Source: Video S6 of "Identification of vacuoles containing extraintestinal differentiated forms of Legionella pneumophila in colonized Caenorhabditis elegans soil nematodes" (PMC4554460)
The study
The authors feed C. elegans on L. pneumophila, or on ordinary food bacteria as a control, and use live DIC microscopy, fluorescence and electron microscopy to ask where in the worm the bacteria are found and what forms they take.

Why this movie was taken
It is a reference view of the reproductive tract in a worm not given Legionella, for comparison with movies of Legionella-fed worms. The animal is a young adult wild-type (N2) hermaphrodite taken from a plate of Escherichia coli OP50. By the live-imaging protocol, worms were anaesthetised in levamisole on an agarose pad. Single-panel, greyscale DIC; no fluorescent marker. Printed labels: G, the U-shaped gonad; O, an oocyte next to the spermatheca; S, the spermatheca, which holds sperm; E, an embryo in the uterine region. Scale bar 5 µm. The frame interval and total duration are not stated; no clock is printed. The file has 180 frames, about 90 of them distinct.

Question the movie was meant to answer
What do the sperm and the neighbouring parts of the reproductive tract look like in a worm without Legionella, and what movement, if any, is seen there?

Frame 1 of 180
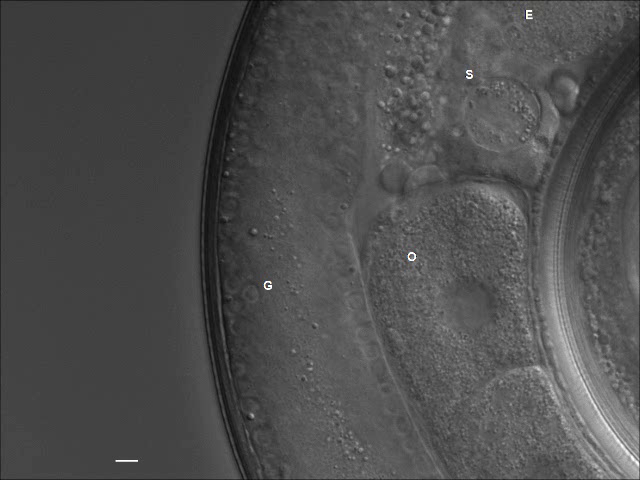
The hermaphrodite gonad works as an assembly line for making embryos. Germ cells proliferate distally and enter meiosis around a shared cytoplasmic core, the rachis, then enlarge into oocytes around the bend. Amoeboid sperm, stored in the spermatheca, release major sperm protein (MSP), which promotes oocyte maturation and sheath contraction. The sheath then pulls the ripe oocyte into the spermatheca, where it is fertilised before passing into the uterus.

Here every stage is present at once. Small round germline nuclei sit near the outer edge of the gonad arm, beside smoother cytoplasm containing scattered granules. The leading oocyte is large, packed with granules that probably include yolk, and still has a clear nucleus near its middle, so it has not visibly undergone nuclear envelope breakdown; a second oocyte queues behind it. The spermatheca is a compact, rounded compartment, about 17 µm across, with small refractile bodies along its wall, probably sperm, which are clearest through their dense nuclei. It holds no oocyte, and an embryo lies beyond it. The larger droplets nearby are probably intestinal storage granules.

This OP50-fed worm sets the baseline: how normal sperm look, and whether they or their surroundings move. One frame cannot show motion, and levamisole mainly paralyses body-wall muscle, so gonadal movement remains possible.

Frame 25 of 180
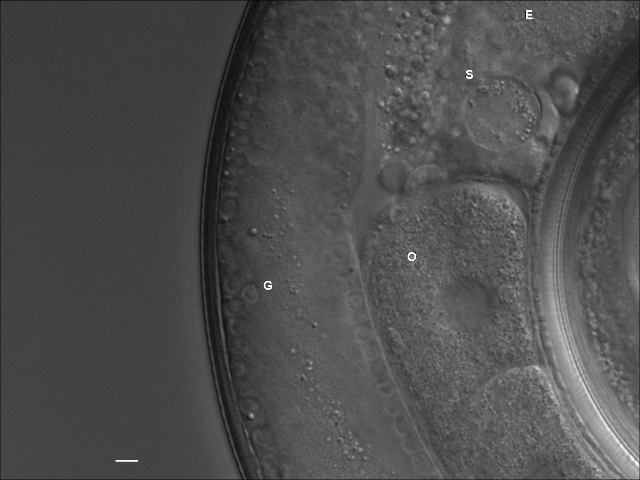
The reproductive tract is holding between ovulations. The leading oocyte keeps its clear, round nucleus in the same place, its end facing the spermatheca is still smoothly rounded, and the second oocyte stays behind it. Neither nuclear envelope breakdown nor a strong sheath contraction is visible. In other studies, envelope breakdown precedes ovulation by several minutes and contractions intensify as it approaches, so this oocyte is probably still waiting in meiotic prophase. With no known frame interval, the length of the wait cannot be judged.

The spermatheca keeps its rounded outline, and the probable sperm remain clustered along its wall, with no swimming or swirling. That fits nematode sperm, which lack flagella and crawl on an MSP-based pseudopod. Small differences in the texture of the spermatheca and the germline nuclei are no sign of sperm migration, because the opening frame is more heavily compressed. Granules in the gonad core shift by only about 0.1 µm, giving no evidence of streaming toward growing oocytes.

The one clear movement lies outside this tract. The neighbouring stretch of body against the worm's concave side, either this worm folded back or another, creeps about 0.4 µm along its length, in the direction from the oocytes toward the spermatheca. The preparation is therefore not completely still.

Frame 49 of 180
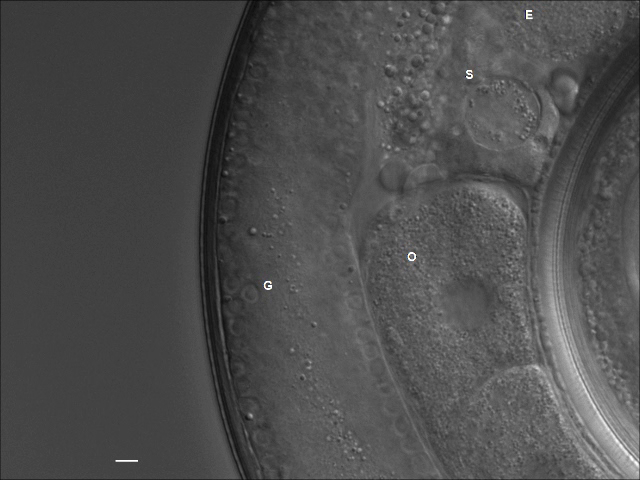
The reproductive tract stays paused, with no visible step toward ovulation. The leading oocyte's nucleus keeps its round, clear outline and its position, so meiotic prophase arrest probably continues; the oocyte's rounded end and its border with the next oocyte also hold their shape, giving no sign of a sheath contraction squeezing the row.

The probable sperm keep nearly the same arrangement along the spermathecal wall, with only small changes in sharpness that do not amount to crawling. In other work, sperm swept out by a passing egg crawl back into the spermatheca. With no egg passing here, the sperm may simply be holding their places, although a short recording could also miss slow crawling. Granules in the gonad core likewise keep their pattern, so any flow feeding the oocytes is too slow to see.

This strengthens the baseline of a quiet spermatheca, but comparing it with Legionella-fed worms requires similar timing and ovulation stage.

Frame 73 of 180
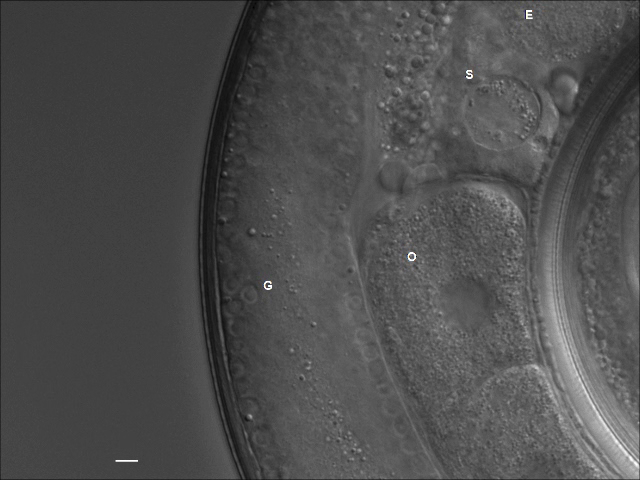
The reproductive tract again shows no step toward ovulation. The leading oocyte keeps its clear nucleus near mid-length and its elongated, blocky shape, with the rounded end of the next oocyte pressed into its rear. In other studies, the first visible signs of ovulation are nuclear envelope breakdown and rounding up of the oocyte, before the sheath pushes it into the spermatheca (PMC5148669); neither change is visible here, which further supports continued prophase arrest. Sperm-derived MSP may not yet have triggered maturation, or mounting and anaesthesia may have slowed the cycle; this movie cannot separate the two.

The probable sperm stay clustered along the same parts of the spermathecal wall, and the spermatheca remains round and egg-free, with no visible squeezing. Granules in the gonad core move only about 0.2 µm, too little to show directed flow. The neighbouring stretch of body keeps creeping past the concave side, by about 1.2 µm since the start. Some body movement therefore goes on beside a tract that is almost still.

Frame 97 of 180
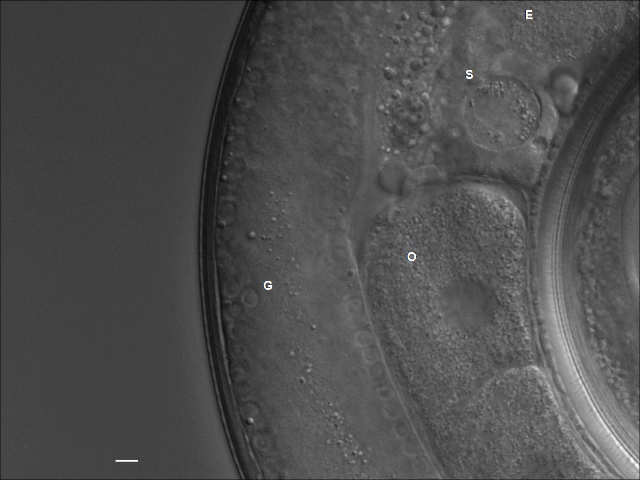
The reproductive tract is still waiting between ovulations. The leading oocyte keeps a clear nucleus and a rounded border with the next oocyte, so the two visible signs of maturation, nuclear envelope breakdown and rounding up, remain absent. The spermatheca stays round and empty of eggs, and the probable sperm hold almost the same pattern along its wall.

The new event is that the worm begins to slide along its own length, carrying the gonad with it. The convex body wall and the germ nuclei beside it advance about 0.8 to 0.9 µm, the gonad core and intestine 0.5 to 0.6 µm, the front of the leading oocyte 0.4 µm, and the spermatheca and the concave cuticle about 0.3 µm, all the same way. The body's outline hardly changes because the wall moves along itself. In cytoplasmic streaming, core material would move past the surrounding germ nuclei; here it does not run ahead of them, and the wall moves too. This points to weak residual body movement or relaxation under the mount rather than sheath activity alone. It gives no evidence of transport into oocytes, or of sperm motility.

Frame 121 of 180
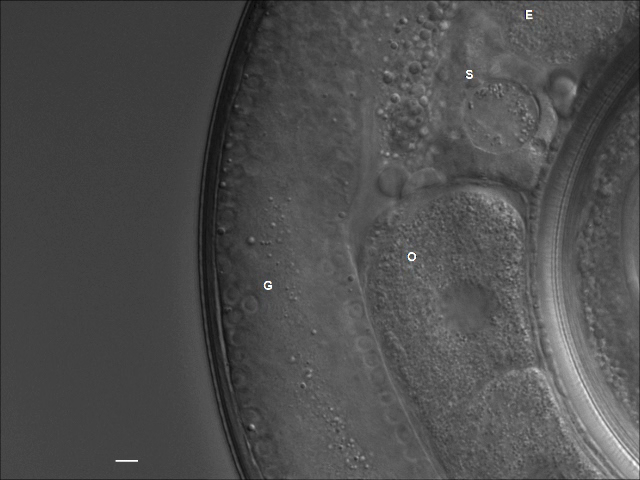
The reproductive tract remains between ovulations, while the worm slides faster along its own length. The germ nuclei at the outer edge and the convex body wall beside them travel together, about 1.4 µm toward the gonad bend. The gonad core moves about 1.1 µm, the intestinal granules 0.9 µm, the front of the leading oocyte 0.8 µm, and the spermatheca and the annulated cuticle of the concave side about 0.6 µm. The organs are thus not slipping inside a fixed skin; wall and organs move along the body's curve, farthest on its outer side.

Streaming toward the oocytes could follow this direction, but it should carry core granules past the nuclei. The core instead lags the outer nuclei and only keeps pace with those at the inner edge, so no streaming can be resolved. The gradual, one-way slide fits weak residual body movement or slow relaxation under the mount better than rhythmic sheath contractions, though its cause cannot be proved here.

The leading oocyte keeps its nucleus and blocky shape, so maturation is still not visible. The probable sperm move with the spermatheca and keep their spacing along its wall, so their small shift is passive transport rather than crawling.

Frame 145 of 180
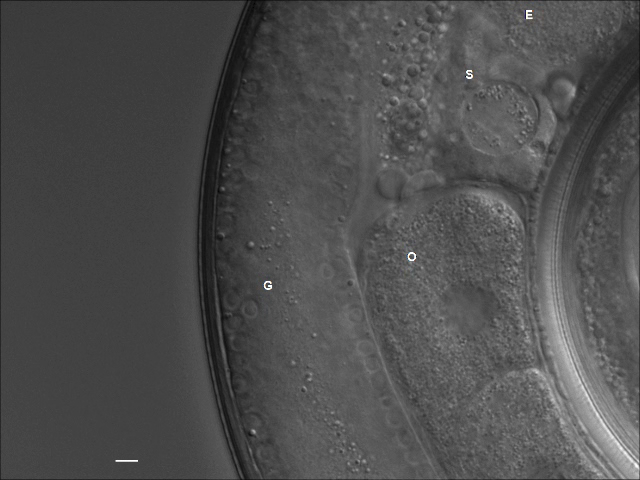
The worm keeps sliding along its own length while the reproductive tract stays between ovulations. The convex body wall and the germ nuclei against it move about 1.1 µm in the same direction as before, and core granules about 0.8 µm, no farther than the germ nuclei on the arm's inner edge. Core cytoplasm is therefore still not seen flowing past its germ cells, so this is bulk displacement rather than resolvable streaming. The concave cuticle and the intestine move about 0.7 µm, the front of the leading oocyte 0.6 µm and the spermatheca 0.5 µm, but the border with the second oocyte only about 0.2 µm. The row of oocytes is thus dragged along incompletely and slightly shortened. A gradual, unreversed slide shared by wall and organs again suggests weak body movement or relaxation more than rhythmic sheath contraction.

The leading oocyte keeps its nucleus, and its blunt end does not push into the spermatheca, so meiotic maturation remains unseen. The probable sperm keep their clusters and spacing as the spermatheca carries them. Some gonad nuclei and a few bodies near the spermathecal wall look clearer, most simply because the tissue has shifted slightly through focus, not because sperm have arrived.

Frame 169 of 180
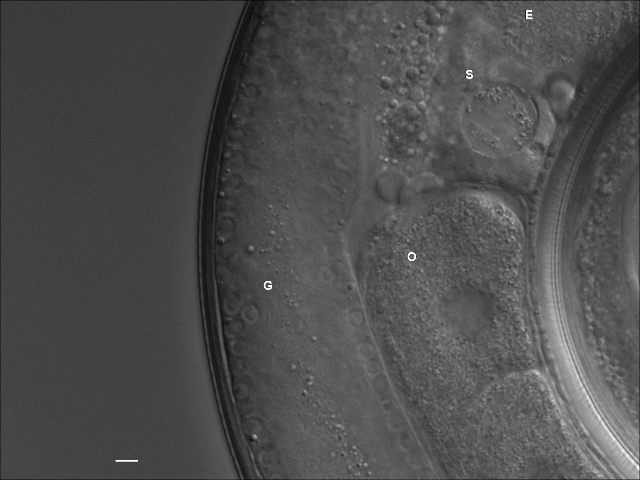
The reproductive tract is still between ovulations, and the slide continues in a way that argues further against normal transport. The convex wall and its germ nuclei move about 1 µm toward the gonad bend, the gonad core 0.8 µm, and the intestine, the concave cuticle, the front of the leading oocyte and the spermatheca about 0.5 to 0.6 µm the same way. Around a U-shaped gonad, assembly-line flow should carry germ material toward the bend but advance oocytes away from it, toward the spermatheca. Here both limbs move in one direction together with the body wall, so the gonad is being carried by the body as it slides along its curve.

The leading oocyte keeps its nucleus and blunt end, so meiotic maturation remains unseen. The probable sperm keep their clusters and spacing along the wall; a few bodies lower in the spermatheca look sharper, most simply from a focus change. For this OP50-fed worm, the baseline is sperm carried passively, with no resolvable crawling or swirling.

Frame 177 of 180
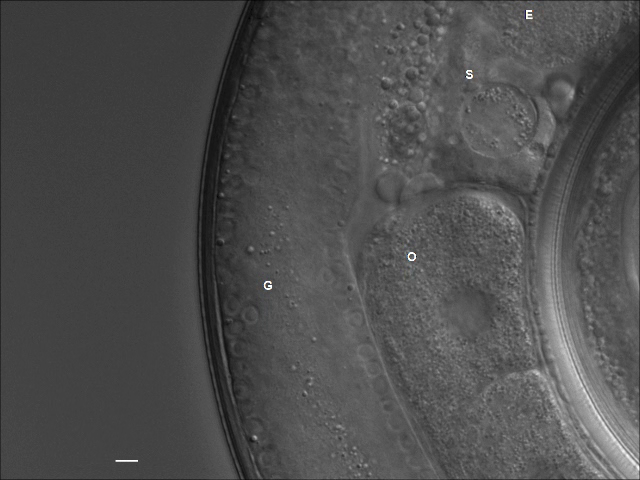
The reproductive tract ends the recording as it began, between ovulations. The leading oocyte still has its nucleus, blunt end and rounded border with the next oocyte, and the spermatheca remains egg-free, so the oocyte is probably still held in meiotic prophase. The probable sperm keep their clusters along the spermathecal wall, with no resolvable crawling or swirling.

The worm is probably still sliding. The outer germ nuclei and core granules step about 0.2 µm in the same direction, which matches the preceding pace from one picture to the next, and no core flow past the nuclei appears.

For the Legionella comparison, this worm shows that resident sperm can keep their places in the spermatheca while the body slides and carries it along. Such carriage should therefore be separated from true sperm motility. However, one anaesthetised animal, without a time scale or a passing egg, cannot rule out slow crawling or show the full range of normal sperm behaviour.

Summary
The hermaphrodite gonad is an assembly line: germ cells enter meiosis around a shared core, enlarge into oocytes around the bend and, when ovulated, enter the spermatheca for fertilisation. Elsewhere, sperm-derived MSP has been shown to promote oocyte maturation and sheath contraction.

This OP50-fed worm shows a pause between ovulations. From frame 1 to frame 177 the leading oocyte keeps its clear nucleus, blunt end and rounded border with the next oocyte, so it is probably still in meiotic prophase. The spermatheca stays egg-free, with probable sperm clustered along its wall.

The tract barely moves up to about frame 73, although a neighbouring stretch of body creeps past by about 1.2 µm. The worm then slides slowly along its own length, detectably by frame 97 and clearly from frames 121 to 169. The convex body wall and adjacent germ nuclei travel about 5 µm, core granules about 3.5 µm, the concave cuticle about 2.5 µm, and the spermatheca and the front of the leading oocyte about 2 µm, all the same way. The outline stays put only because the wall slides along itself. Weak residual body movement or relaxation under the mount is the likely cause. Real durations are unknown.

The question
The movie answers partly. It clearly shows the resting tract without Legionella (frames 1 and 49): small refractile probable sperm along the wall of a compact spermatheca, granular oocytes with a clear nucleus in the leading one, an embryo beyond, and germ nuclei edging the gonad arm. Sperm identity rests on their place and appearance, without a marker.

On movement, frames 97, 145 and 177 show a slow, one-way slide of body wall and organs that carries the probable sperm passively. Those bodies that could be followed stayed within about 0.6 µm of the spermatheca's own motion; others blurred in and out of focus. I saw no swimming, swirling, resolvable crawling, ovulation or clear streaming. With only about 30 distinct pictures, no time scale, no passing egg and one animal, slow crawling cannot be excluded, nor the normal range defined.

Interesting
First, the slide is uneven. The convex wall moves about twice as far as the concave cuticle, as a curved body sliding along its arc would require, but the border of the second oocyte moves only about 1 µm, so the leading oocyte shortens by nearly 1 µm (about 2%). The oocyte row may be held back by its attachments, or the body may be flexing. The neighbouring body moves the opposite way, as two limbs of one folded worm could, yet mostly earlier. I am confident that the wall moves, but not of the cause. Timed, wider-field tracking of body wall and sheath, under different anaesthetics, would test it.

Second, the leading oocyte's nucleus shows no obvious nucleolus. In other work the nucleolus disappears completely in the most mature oocytes (PMC3388055), so this cell may be well advanced although its envelope persists. My confidence is low, because one focal plane could miss it. A fibrillarin reporter, followed through ovulation, would decide.

Third, the probable sperm line the spermatheca unevenly, concentrated on the sides facing the uterus and the nearby body wall. They may hold to folds or particular wall cells, or the optical section may create the bias. Confidence is moderate for the pattern and low for its meaning. Three-dimensional imaging of labelled sperm nuclei, before and after ovulation, would test it.

